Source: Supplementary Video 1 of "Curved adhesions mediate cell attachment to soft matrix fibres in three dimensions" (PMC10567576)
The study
The authors grow cultured human cells on transparent SiO2 chips carrying nanoscale bars or pillars, coated with matrix proteins, to study how the shape of a surface relates to integrin-based cell-matrix adhesion. The plasma membrane wraps around these structures and is bent there; the surface between them is flat.

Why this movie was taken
To follow integrin β5 over time in a live U2OS cell on a regular array of vertical nanopillars coated with vitronectin, a ligand of integrin αvβ5. No drug or knockdown is stated. Three panels show the same field. Left: ITGβ5-GFP, blue on white, darker meaning more signal. Middle: the plasma membrane dye CellMask, red on white, darker meaning more signal. Right: the ITGβ5/membrane ratio, normalized by its mean per cell, in the Parula colour scale (blue low, yellow high, bar 0 to 3), black outside the cell. One frame every 15 s; the printed clock (h:min:s) runs from 00:00:00 to 01:21:15. Scale bar 5 µm.

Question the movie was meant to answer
How does the integrin β5 signal, compared with the membrane signal, behave over time at the pillars and elsewhere in the cell?

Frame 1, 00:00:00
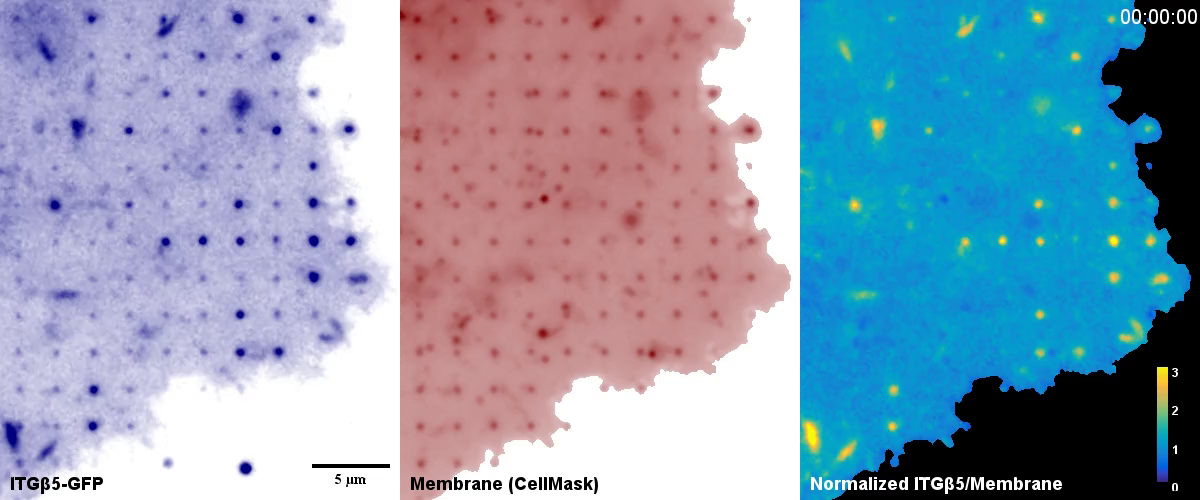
This is the edge of a spread human U2OS cell gripping vitronectin through integrin αvβ5, a transmembrane receptor that binds the matrix outside and recruits adaptor proteins inside. On flat surfaces, αvβ5 is known to gather in actin-linked focal adhesions and in clathrin-associated adhesions. Here the membrane also wraps around the pillars, so the experiment asks whether bent membrane supports β5 clusters too, and how long they last. Wrapping stacks extra membrane at each pillar, which raises any membrane signal there; dividing ITGβ5-GFP by CellMask tests for enrichment beyond that.

At the start, the cell already holds β5 at pillars, but selectively. CellMask marks a fairly regular lattice of dots, so membrane appears to wrap most pillars under the cell, yet only a subset reaches ratios of about 2–3, many of them toward the protruding margin. Neighbouring wrapped pillars stay near the cell average of 1, so wrapping alone does not explain the accumulation. Between pillars, β5 also forms elongated patches near the margin and deeper in the cell, probably focal adhesions. Elsewhere it is diffuse and tracks the membrane. One frame cannot show whether the pillar clusters are growing, stable or turning over, or whether they bear force.

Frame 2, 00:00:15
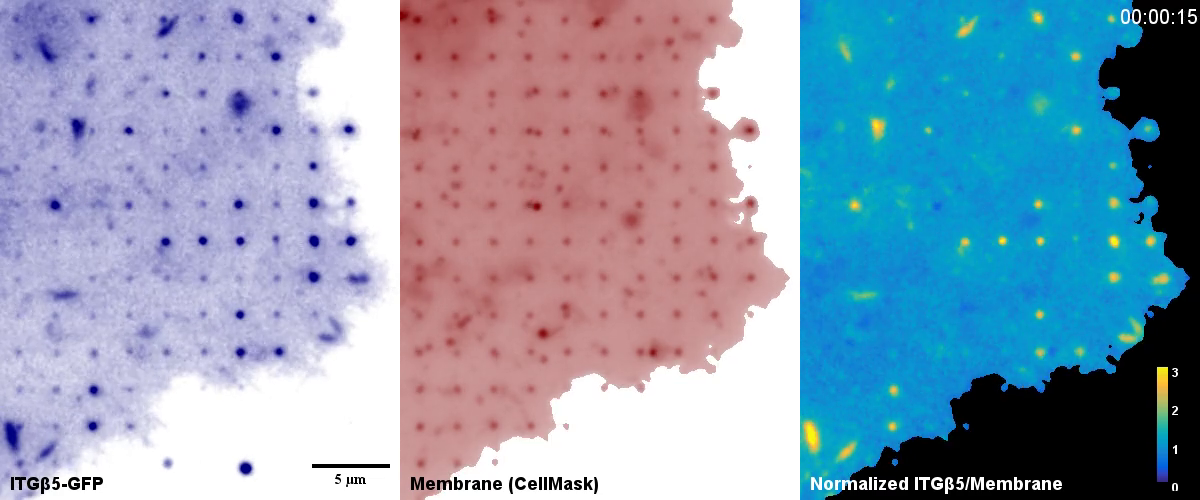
The β5 clusters hold steady over these 15 s: the same pillars stay enriched at about 2–3, their wrapped neighbours stay near 1, and the elongated patches between pillars keep their places and shapes. β5 at these pillars is therefore not flickering on this timescale, though 15 s is too short to judge lifetime, since adhesions and clathrin structures can both last minutes.

The membrane is livelier. Some CellMask spots off the lattice shift or change in brightness without matching β5 enrichment, probably endocytic vesicles carrying dye. The cell outline appears to recede between the edge pillars, leaving necks, but β5-GFP, which is not masked, still reaches almost as far as before. The edge therefore need not have moved; the CellMask outline probably cut off more of the thin, dim lamella in this frame.

β5-GFP also marks two spots beyond the outlined edge, in both frames. The faint one lies on a pillar site, whereas the strong one sits roughly 0.4 µm off the lattice; whether either is thin membrane, cell remnant or other fluorescent material is unclear.

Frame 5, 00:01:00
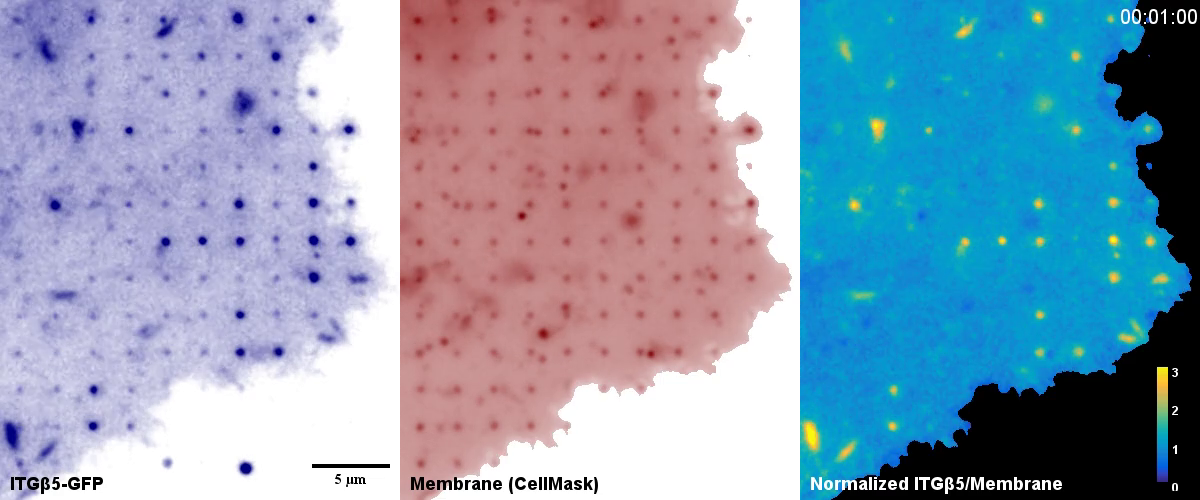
The β5 clusters at pillars last through the first minute: the same pillars stay near 2–3, their membrane-wrapped neighbours stay near 1, and the elongated patches persist. Whatever retains β5 there outlasts the membrane's faster movements.

One small change stands out beside the brightest pillar near the margin. Its β5 spot was slightly elongated. A small β5-rich punctum is then resolved next to it, shifting to roughly 1 µm away by 01:00 while the pillar cluster stays. This could be a vesicle carrying β5 or a small cluster sliding along the membrane; the frames do not show whether it came from the pillar.

A bright CellMask spot deeper in the cell moves about 1 µm, and a local dip in the ratio moves with it, supporting a β5-poor, probably endocytic, vesicle.

At the margin, the narrow gaps beside the edge pillars have been closed again since 00:00:30 while the β5-GFP edge has stayed put, so they were most likely the outline shifting over thin lamella, not a retraction.

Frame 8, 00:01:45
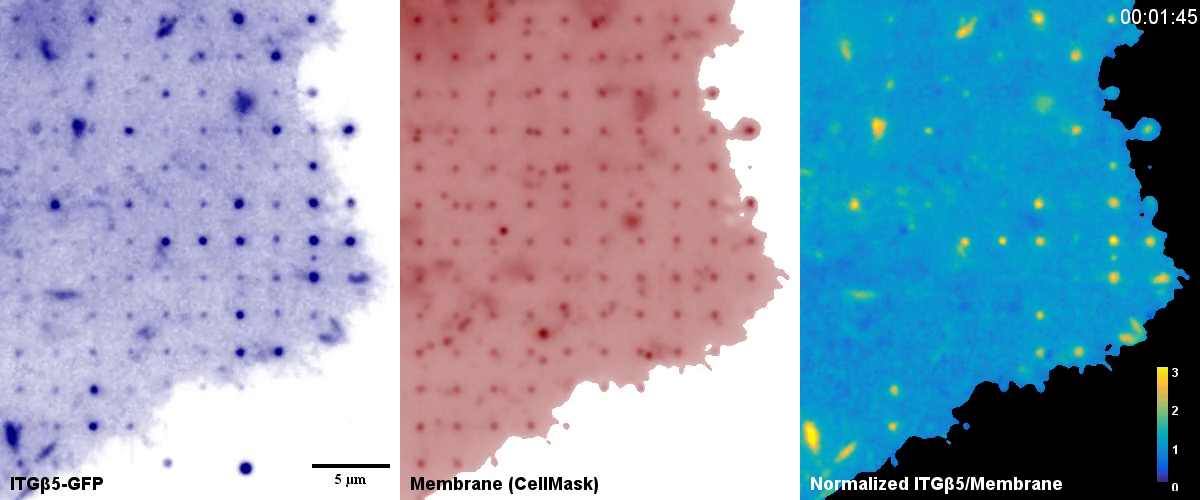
The β5 clusters at pillars keep holding through 01:45, as do the elongated patches between pillars, so their retention now spans nearly two minutes without visible loss. The β5 punctum beside the brightest margin pillar settles about midway between two pillars by 01:15 and then stays there, at a ratio of about 1.7–1.8 and no dimmer than at 01:00, while both pillar clusters keep their signal. That fits a small cluster that has become anchored on flat membrane, though a paused vesicle is also possible.

The bright CellMask spot deeper in the cell travels roughly another 1.5 µm, consistent with continuing vesicle traffic.

The outline draws in abruptly at 01:45 on both the side and lower margins, again leaving necks around edge pillars. Such a simultaneous jump, with β5-GFP still present across the excluded strip, points to the mask level over a thin edge and not to retraction. One necked pillar is barely β5-enriched, so the extra membrane wrapped there probably keeps it inside the outline without a strong β5 anchor.

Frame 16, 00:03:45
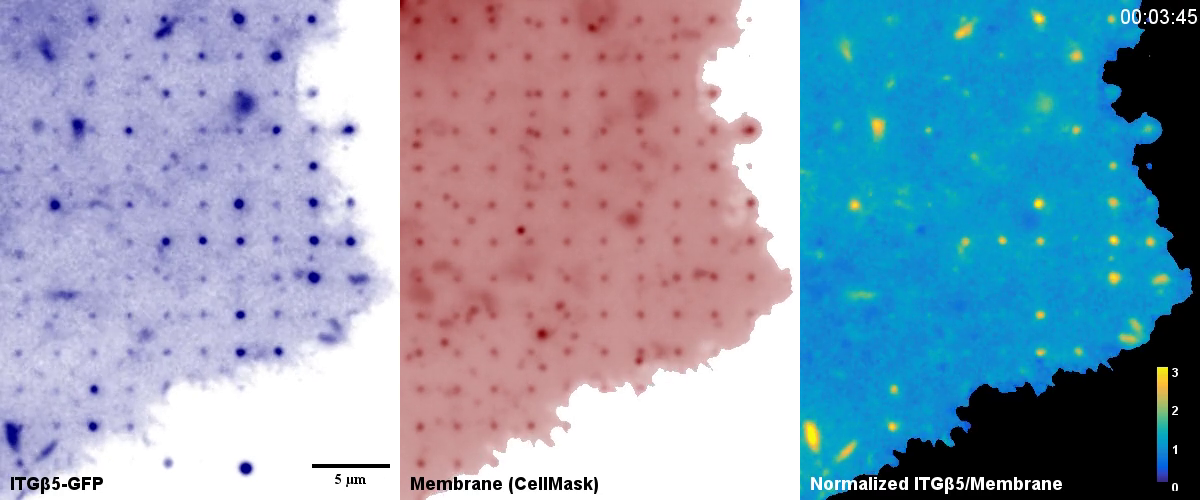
The cell keeps β5 at its enriched pillars while a small β5 cluster on flat membrane weakens. The punctum between two margin pillars holds its place but falls from a ratio of about 1.8 to 1.5 by 03:45, remaining visible. Of the clusters either side of it, one holds and the other gains slightly. Exchange of β5 out of a less anchored cluster is likely, though a vesicle drifting out of focus could look the same. The elongated patches persist, so flat membrane also supports durable β5 assemblies, probably focal adhesions.

Pillar retention is not uniform: an enriched pillar deeper in the cell drops from about 2.5 to 2.2 and one near the lower margin falls slightly, while a pillar further in rises to nearly 3. This is a first hint that sites gain and shed β5 separately.

The tip moves outward by about 0.3 µm, seen in β5-GFP as well as in the outline, without new β5 clusters. This fits thin lamella advancing over existing adhesions. The bright CellMask spot wanders back and forth by one to two micrometres, as vesicles do.

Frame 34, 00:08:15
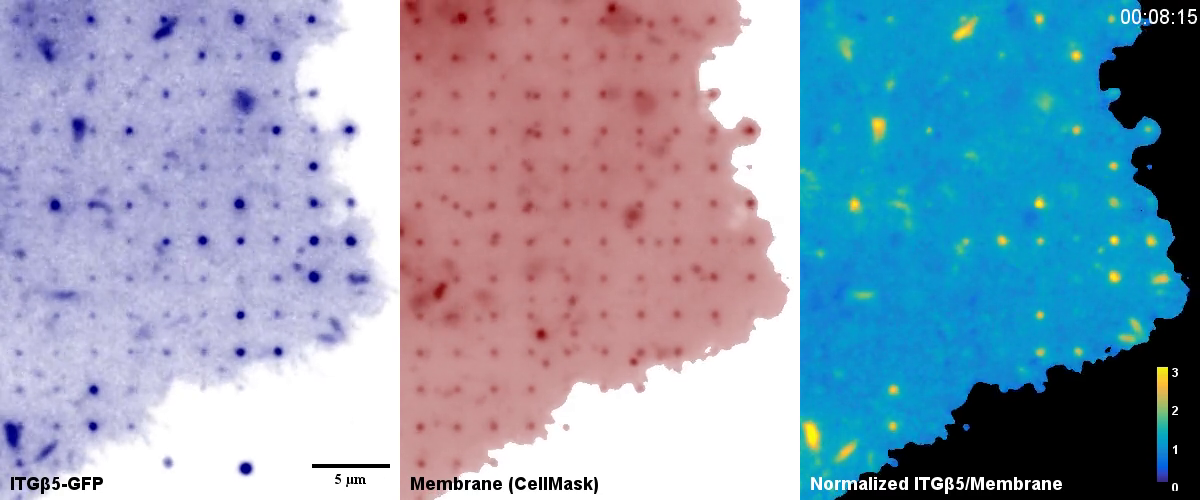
The cell keeps β5 at its strongest pillars for over eight minutes, while weaker sites slowly readjust. In the row just behind the tip, a deeper pillar and a neighbour fall from about 2.2 to 1.9, and an edge pillar above falls from about 2.35 to 2.1. A pillar near the lower margin rises from about 2.2 to 2.5. None is emptied, which supports gradual exchange of β5 within standing clusters.

The small β5 punctum between two margin pillars brightens again by 04:30 and shifts up to a micrometre inward by 06:00, then stays. It is a mobile but lasting structure, either a β5 cluster sliding on flat membrane or a β5-bearing vesicle.

Flat membrane is also changing: a short arc of β5 sharpens beside an enriched pillar deep in the cell, perhaps a forming adhesion, while established patches persist.

A bright CellMask vesicle, nearly parked until about 06:15, then runs roughly 4 µm toward the margin in a minute, probably motor-driven. The thin lower margin dims in β5-GFP, so it is probably thinning or withdrawing. Membrane remains on one β5-poor pillar there, so wrapped membrane can linger without β5 enrichment.

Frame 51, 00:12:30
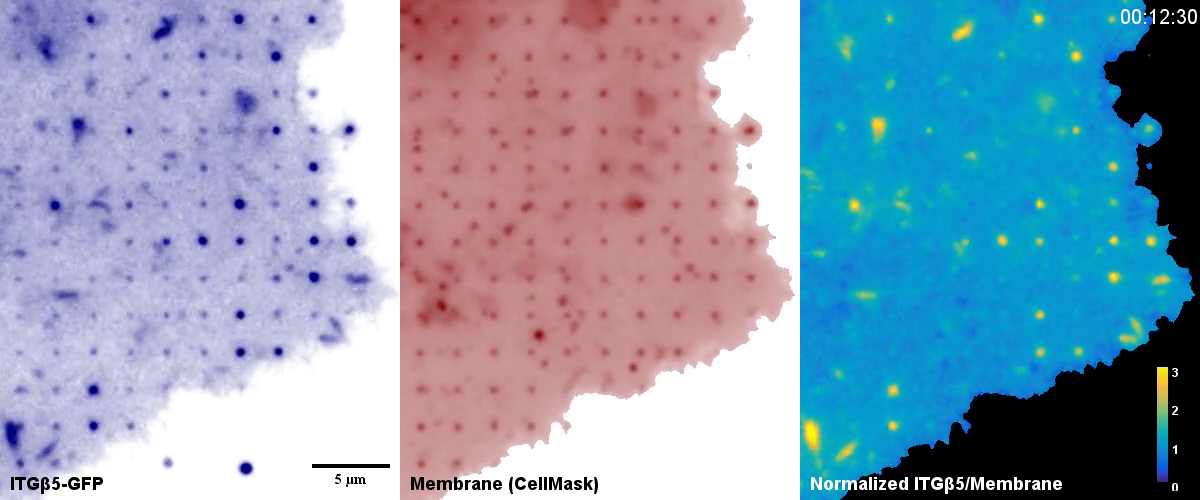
The cell is losing β5 gradually at one margin pillar while most enriched neighbours keep theirs, which suggests that pillar adhesions are released individually. This pillar, just inside the edge two rows above the brightest margin cluster, falls from about 2.1 to below 1.8. Its ITGβ5-GFP spot shrinks by nearly half while CellMask still marks the wrapped pillar, so β5 is leaving bent membrane that remains in place. Weakened ligand or adaptor binding could cause this.

The thin lamella just outside it also loses both CellMask and ITGβ5-GFP from about 08:30, so the gap drawn there marks real thinning even though its outline opens and closes. The β5 decline was already under way at 08:15, so this thinning is unlikely to have started it, but could have hastened it.

The faint β5 punctum between the margin pillars barely moves, which favours a membrane-anchored cluster over a travelling vesicle. The elongated flat patches also persist.

Deeper in, a broad CellMask-rich body about a micrometre wide, probably a dye-bearing endosome, slides onto a strongly enriched pillar. CellMask there roughly doubles and the ratio eases from about 2.9 to 2.6, while the β5-GFP spot does not shrink.

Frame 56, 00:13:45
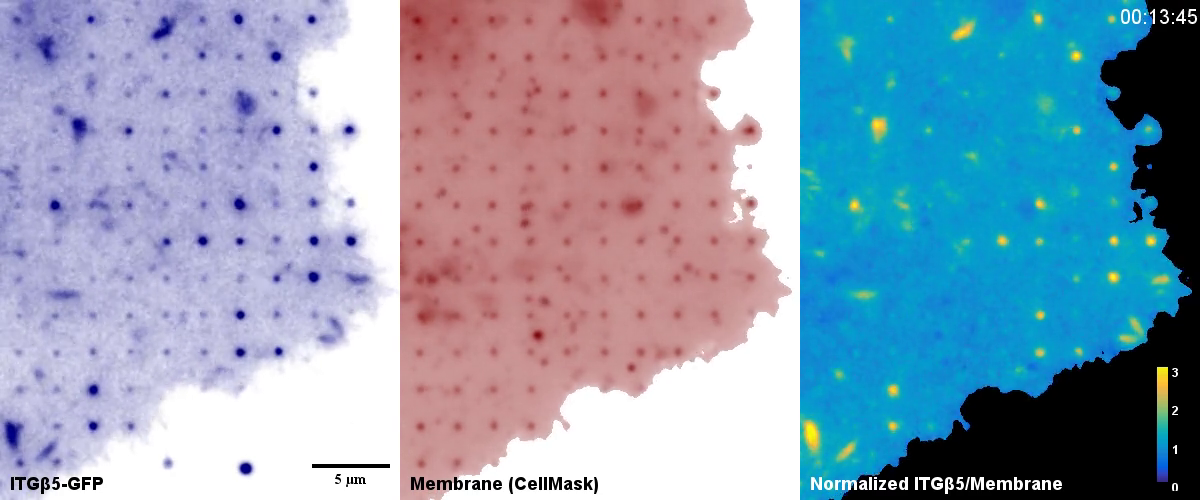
The cell goes on shedding β5 at one margin pillar while largely keeping its other adhesions over these 75 s. The ratio there slips from about 1.8 to 1.6 and its ITGβ5-GFP spot shrinks further, so the loss has not paused. The next-but-one row shows the reverse: the pillar inside the strongest margin cluster starts to gain, from about 1.45 to 1.65. Opposite changes at nearby wrapped pillars suggest local control of β5 binding. The other strong pillars stay near their earlier ratios, and the elongated patches near the tip keep their places.

The faint β5 punctum between the margin pillars fades and is no longer distinct by 13:45, so this small flat-membrane cluster or vesicle lasted about 13 minutes, far less than the large patches.

The gap beside the fading pillar opens and closes from frame to frame, but the lamella there has become thin and dim in both signals, so small changes in the mask redraw it. Membrane remains on the edge pillar beyond the gap despite little β5 enrichment, so wrapping and strong β5 clustering again appear separable.

Small CellMask puncta rearrange deeper in the cell without matching β5 changes, as expected for dye-bearing endosomes.

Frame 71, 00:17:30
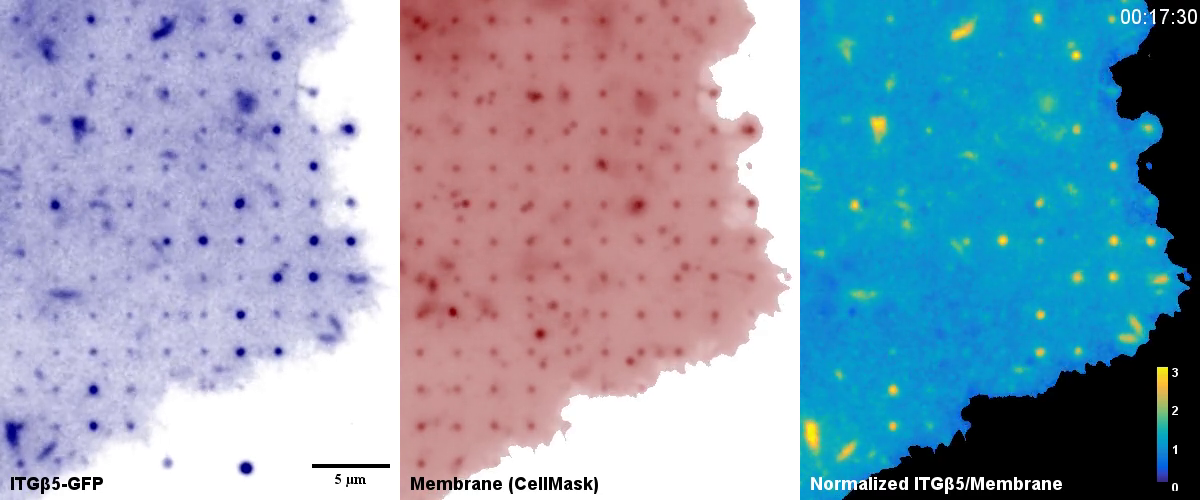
The cell now builds up β5 at a pillar it had already wrapped, the clearest gain so far. This pillar is the inner neighbour of the strongest margin pillar, in the row leading to the tip. Its ratio climbs steadily from about 1.6 to 2.4, with most of the rise after 15:00. ITGβ5-GFP itself darkens while CellMask shows no matching increase, so β5 is being added to bent membrane already in place. Gradual capture of diffusing receptors by vitronectin and cytoplasmic adaptors would fit this speed. No bright β5 punctum is seen arriving, though small vesicles could deliver it unseen. An edge pillar high on the side margin also gains, from about 1.8 to 2.2.

The strongest neighbour declines modestly from about 2.9 to 2.6. The frames do not show β5 passing between them, and independent exchange with a shared diffuse pool is equally plausible. The pillar under the broad dye-rich body drops to about 2.2 as CellMask there climbs further, so much of this fall is added membrane signal, not β5 release.

Most other pillar clusters and the flat patches near the tip persist. The side gap is inside the outline at 17:30, but the lamella there remains thin, with below-average β5 and no adhesion.

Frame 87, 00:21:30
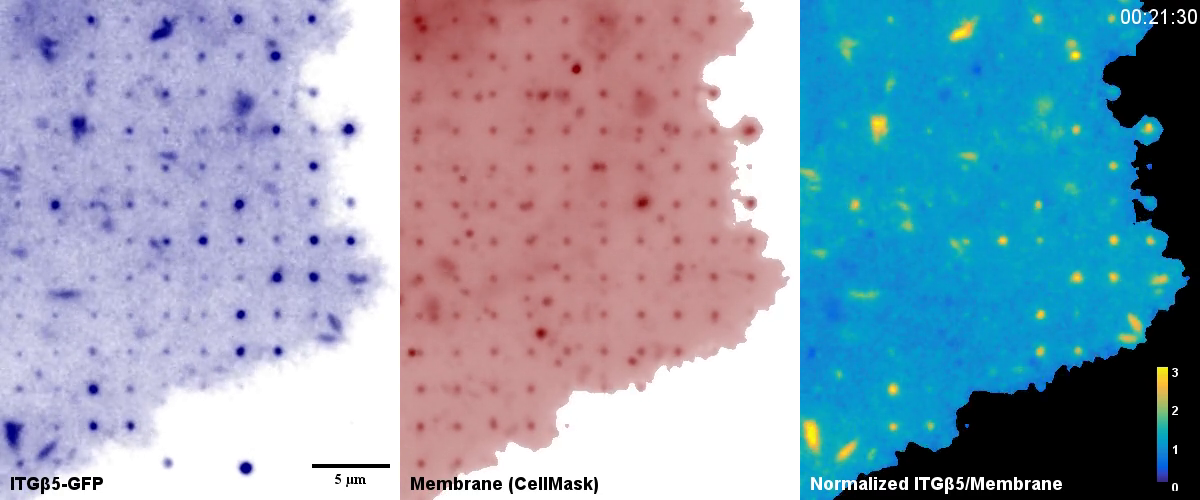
The cell keeps adding β5 at the pillar inside the strongest margin cluster: its ratio rises further, from about 2.4 to above 2.7, and its ITGβ5-GFP spot enlarges, so the earlier gain was lasting and not flicker. Other wrapped pillars change separately. The upper edge pillar on the side margin climbs to about 2.7, and one at the lower margin rises from about 1.5 to 1.9 as its GFP spot darkens while its inner neighbour eases only slightly. The outermost strong pillar one row above the tip row falls from about 2.5 to 2.25. None shows a matching CellMask change. Local differences in ligand or adaptor binding could explain this, and no β5 is seen crossing between pillars. Most other pillar clusters persist.

On flat membrane, one of the paired elongated patches near the tip becomes more compact and richer in β5, probably a maturing focal adhesion.

The side lamella stays thin throughout, and its outline breaks up at 21:30 without a matching change in β5-GFP, so no new retraction is shown. Meanwhile, a bright CellMask vesicle enters from deeper in the cell, covers roughly 3 µm by 20:15 and nearly parks, with no matching β5 enrichment.

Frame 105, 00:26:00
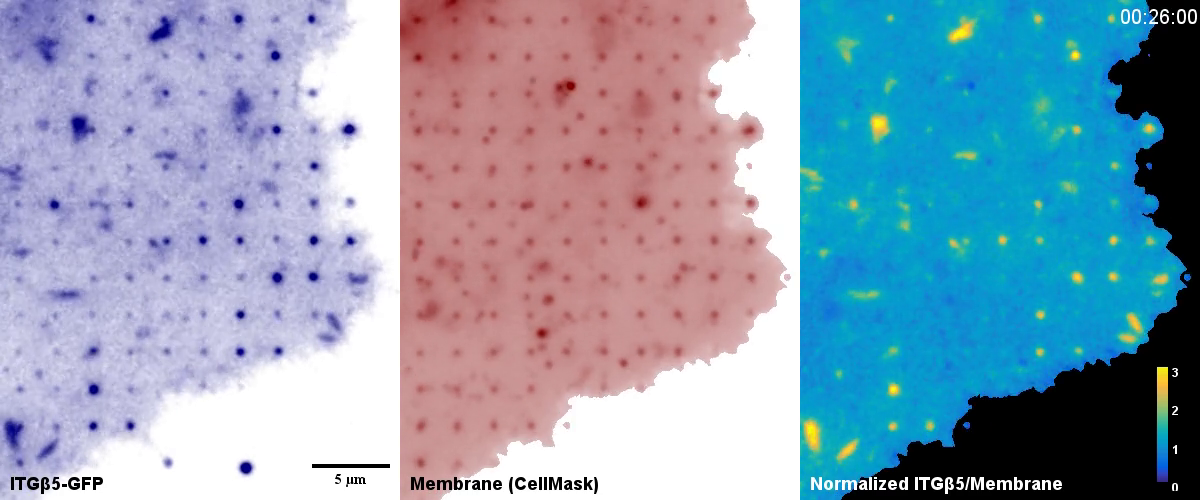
The cell keeps redistributing β5 pillar by pillar, with most sites holding. The clearest gain is at a wrapped pillar deeper in the lower part of the cell, next to a strongly enriched one: at about 1.4 before, it reaches nearly 1.8 as ITGβ5-GFP darkens, with no comparable rise in CellMask. This again suggests β5 capture on membrane that was already bent, perhaps from the diffuse pool. The lower-margin pillar that had recently gained continues upward, from about 1.9 to 2.15. Losses run alongside: a pillar one row below the strongest pair drops from above 2.5 toward 2.25 and its β5 spot shrinks, and the outermost strong pillar one row above the tip row falls from about 2.25 to below 2. Both keep their wrapped membrane.

The pillars in the row leading to the tip stay strongly enriched, and the paired elongated patches enlarge slightly, so flat adhesions grow while pillars exchange.

At the tip, the thin edge withdraws slightly, leaving a small membrane remnant on the outermost pillar with little β5 enrichment. The side lamella remains thin, and the bright CellMask vesicle drifts only about a micrometre.

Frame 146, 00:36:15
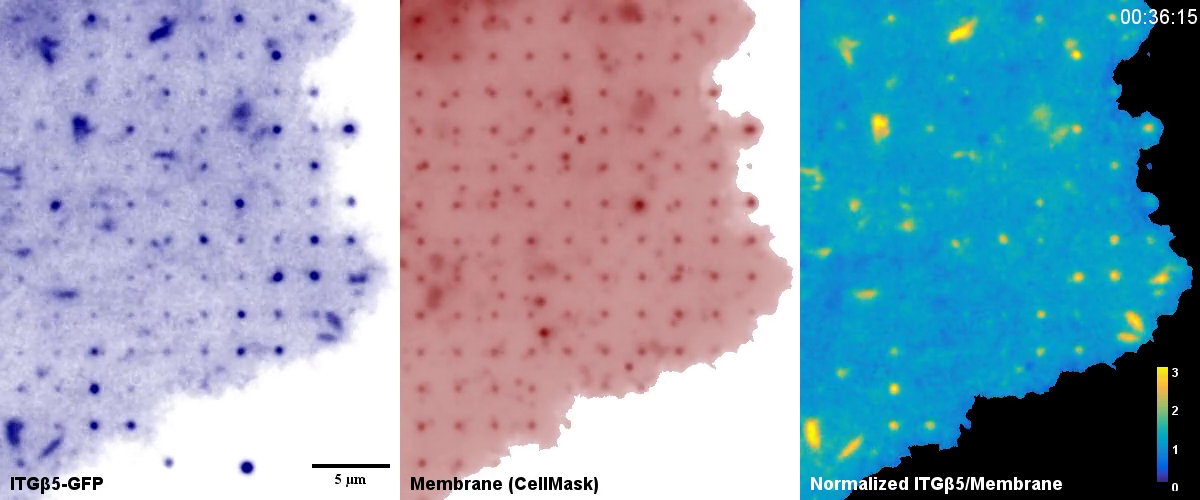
The cell enlarges its flat-membrane β5 adhesions at the tip while pillars change singly. The tip edge advances by about 0.4 µm between 29:30 and 31:00, in β5-GFP as well as CellMask. The β5 patch behind it lengthens toward the margin, from about 1.1 to 1.6 µm and clearest at 32:45–34:30. This order suggests the protruding edge made new contacts with vitronectin and the adhesion extended into them, probably linked to actin, though the frames show neither force nor actin. The paired patches nearby also grow, by about a third. Deeper in the cell, one elongated patch thins and fragments while an off-lattice spot gathers β5 to about 2, so flat adhesions assemble and disassemble individually.

The two pillars in the tip row stay near 2.5–3, but the outermost pillar one row above falls further, from about 2 to 1.7, and a strong pillar at the top of the field drops below 2. The deeper pillar that had reached nearly 2 by 26:00 keeps its gain, with a dark ITGβ5-GFP spot still present at 36:15. The outermost pillar reached by the tip stays poor in β5, again separating wrapping from enrichment.

